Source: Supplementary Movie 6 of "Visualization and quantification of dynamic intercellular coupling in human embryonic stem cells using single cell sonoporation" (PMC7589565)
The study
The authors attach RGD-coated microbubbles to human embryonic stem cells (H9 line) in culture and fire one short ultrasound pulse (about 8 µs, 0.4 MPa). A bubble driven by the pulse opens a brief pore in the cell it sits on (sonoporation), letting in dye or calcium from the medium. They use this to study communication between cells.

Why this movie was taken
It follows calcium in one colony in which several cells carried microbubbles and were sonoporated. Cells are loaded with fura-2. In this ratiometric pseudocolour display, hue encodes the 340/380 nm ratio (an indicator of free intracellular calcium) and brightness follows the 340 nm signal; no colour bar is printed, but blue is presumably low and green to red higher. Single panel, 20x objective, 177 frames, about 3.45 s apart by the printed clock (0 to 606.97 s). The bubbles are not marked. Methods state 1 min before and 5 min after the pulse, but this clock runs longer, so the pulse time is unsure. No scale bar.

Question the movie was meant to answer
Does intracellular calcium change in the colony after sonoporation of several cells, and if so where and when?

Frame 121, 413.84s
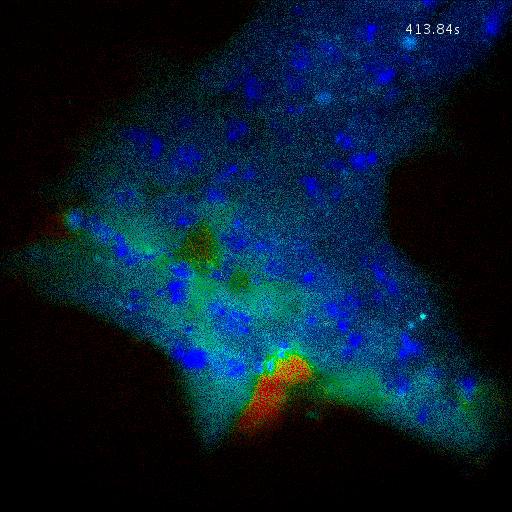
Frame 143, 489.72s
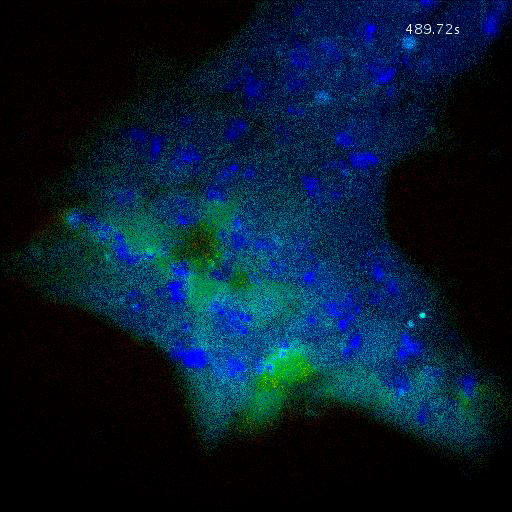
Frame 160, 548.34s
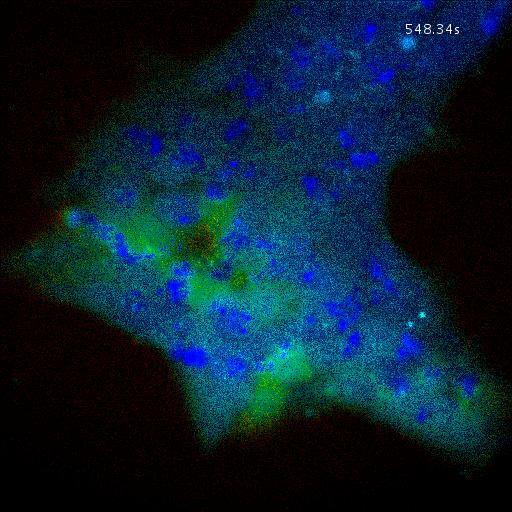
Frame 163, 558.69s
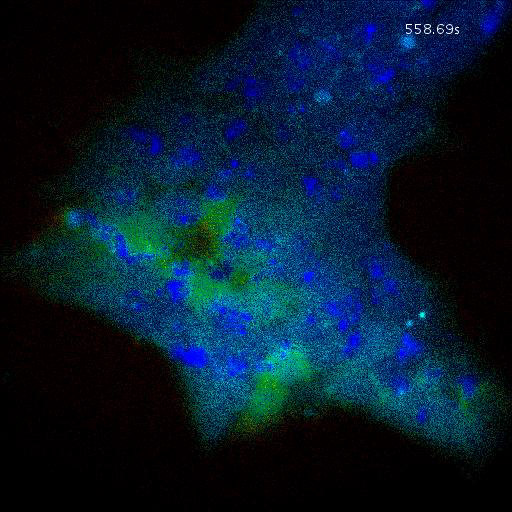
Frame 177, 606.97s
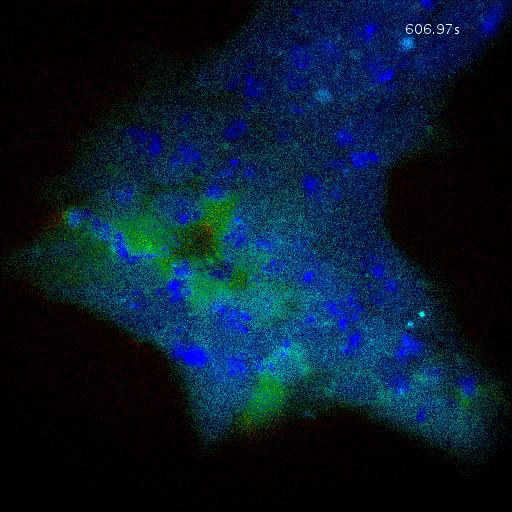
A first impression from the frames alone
Slow second calcium rise around one wounded cell after the first wave has cleared. Frames show: these cells took part in the first wave and partly recovered. They then climbed again over tens of seconds to minutes, with no front, and were still climbing at the end while most of the colony sat near rest. The rise is strongest above the source and in the wedge facing the left tip, so two leaking sites may feed it. Established: calcium can come from coupled neighbours, store-operated channels or ATP, and prolonged elevation can mark injury. Inference: a wounded cell that stays open may put its contact neighbours into a second, minutes-long state distinct from the fast wave, so a five-minute recording would miss the outcome.

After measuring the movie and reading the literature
Calcium climbs again around one wounded cell
After a fast calcium wave crossed a stem-cell colony and faded, patches close to one wounded cell that stayed abnormal slowly rose in calcium again and were still high when filming stopped, while areas around two other wounded cells in the same colony did not.

The mechanism is untested here: no blocker, viability dye, raw channel or longer recording exists. What can be judged is whether, where and how often calcium rises again after the wave.

It does, locally. Just above the interior wounded cell the ratio index went from 15 at rest to 83, fell to 43, then climbed to 93 by the end; in the wedge to the left it went 18, 99, 63, 96. Distant cells changed by one unit. By a strict test, fall then rise, 25 of 91 tiles within 50 px of that source qualify, 2 of 92 at 50-90 px and 0 of 226 farther away. So it is a set of patches beside the wound and not a whole ring; the southern neighbour hardly changed. The display can read falsely high where dye is lost, but in the two main patches 340 nm brightness rose, background was flat and drift was below a pixel. In 7 of 33 rising tiles brightness did fall, so those are less safe.

The other wounds in the colony give a useful contrast. The south and south-east sources kept their dye (0.93 and 1.01 of rest) and had 0 of 80 and 0 of 23 such tiles nearby. The interior source fell to 0.61. The left tip, at 0.82, had 8 of 33, though these lie in or next to the shared wedge.

Of three other colony movies, one repeats it: in S10 the source fell to 0.55 and 21 of 31 adjacent tiles fell and rose again. S11 gave 1 of 103. S9 gave 2 of 79; its slow risers had mostly not fallen first, so it supports the authors' late-wave reading at least as well. Cells not touching the wounded cell stayed flat in S7 and S8, yet the isolated S7 cell showed a weak second rise of its own, which favours a cell-intrinsic process more than I would like.

My best account, about even odds, is that a cell which stays damaged keeps feeding some coupled neighbours. Injury is inferred from dye loss, and coupling is assumed.

The paper contains part of this. Figure 8C plots slow late rises in S9 and reads them as wave steps; Figure 9A shows the S10 halo at 300 s without comment in the text read. For S6 it gives initial speeds only; the figure itself sits in a Word file that could not be opened. A preprint abstract reports a distinct gap-junction dependent first-ring response to single-cell laser injury. What remains is modest: a recover-then-rise pattern at one to two of four sources in S6 and at the source in S10.

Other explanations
1. Cell-intrinsic late calcium rise (delayed overload, store-operated entry). For: the isolated sonoporated S7 cell, with no neighbour touching it, shows a weak second rise of its own (R 104 to about 118, then 114; slight upturn in Fig 7B); the rising patches are uneven rather than a full ring. 20%.
2. Local ATP or stretch from the shrinking source. For: slow, no front. Against: the separate S7 and S8 cells were silent, though they were not beside a dye-losing colony source. 12%.
3. Slow continuation of the intercellular wave, the authors' reading of S9 cells 7 and 8 (0.27 and 0.15 um/s, Fig 8D). It fits S9, where most risers had not fallen first, but not S6 or S10, where the same tiles had already peaked and recovered. 10%.
4. Display or background artefact. Unlikely for the upper and wedge regions (stable or rising 340, flat background), but may contribute to the minority of tiles with falling 340 and to S10's innermost ring (6 of 21 risers). 8%.
The reader's two-source idea is unresolved: tiles near the left tip do rise (8/33), but the tip's own ratio dropped at about 450-470 s (R about 210 to 120) while the wedge kept climbing.

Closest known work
Nearest opened: PMC7589565 (source paper). Same: slow late rises beside a sonoporated cell (Fig 8C) and a halo at 300 s (Fig 9A). Left as new: in S6 and S10, areas that had peaked and recovered rise again, at some sources and not others.
PMC13738708 (opened; only abstract and significance available; preprint): laser injury of one endothelial cell gives a distinct, carbenoxolone-sensitive response in the first ring, with ATP needed farther out. Same: a first-ring response separate from the wave. Time course not given; different cells and injury.
PMC6409003 (opened, passages): fast wave and oscillations in wounded corneal endothelium, and cites a slow wave about one hour later in some epithelia. Differs in wound and timing.
PMC4496347 (opened, passages): photodynamic injury of one cell, calcium wave and connexin-dependent apoptosis in bystanders; no late second rise in the passages read.
PMC5640625 (not opened; search abstract): astrocyte waves by gap junctions near, ATP far.

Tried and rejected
Drift, duplicate frames, background change and stray light do not explain the upper and wedge regions. An apparent rise at (487,53) is field-edge dimming (V 38 to 8) and was discarded. My first view that S9 repeats the finding was dropped after the tile test (2/79). My first dismissal of the left tip as a feeder was softened for the same reason. First S8 boxes fell on background and were replaced by whole-cell masks; one mask merging source and neighbour was not used.

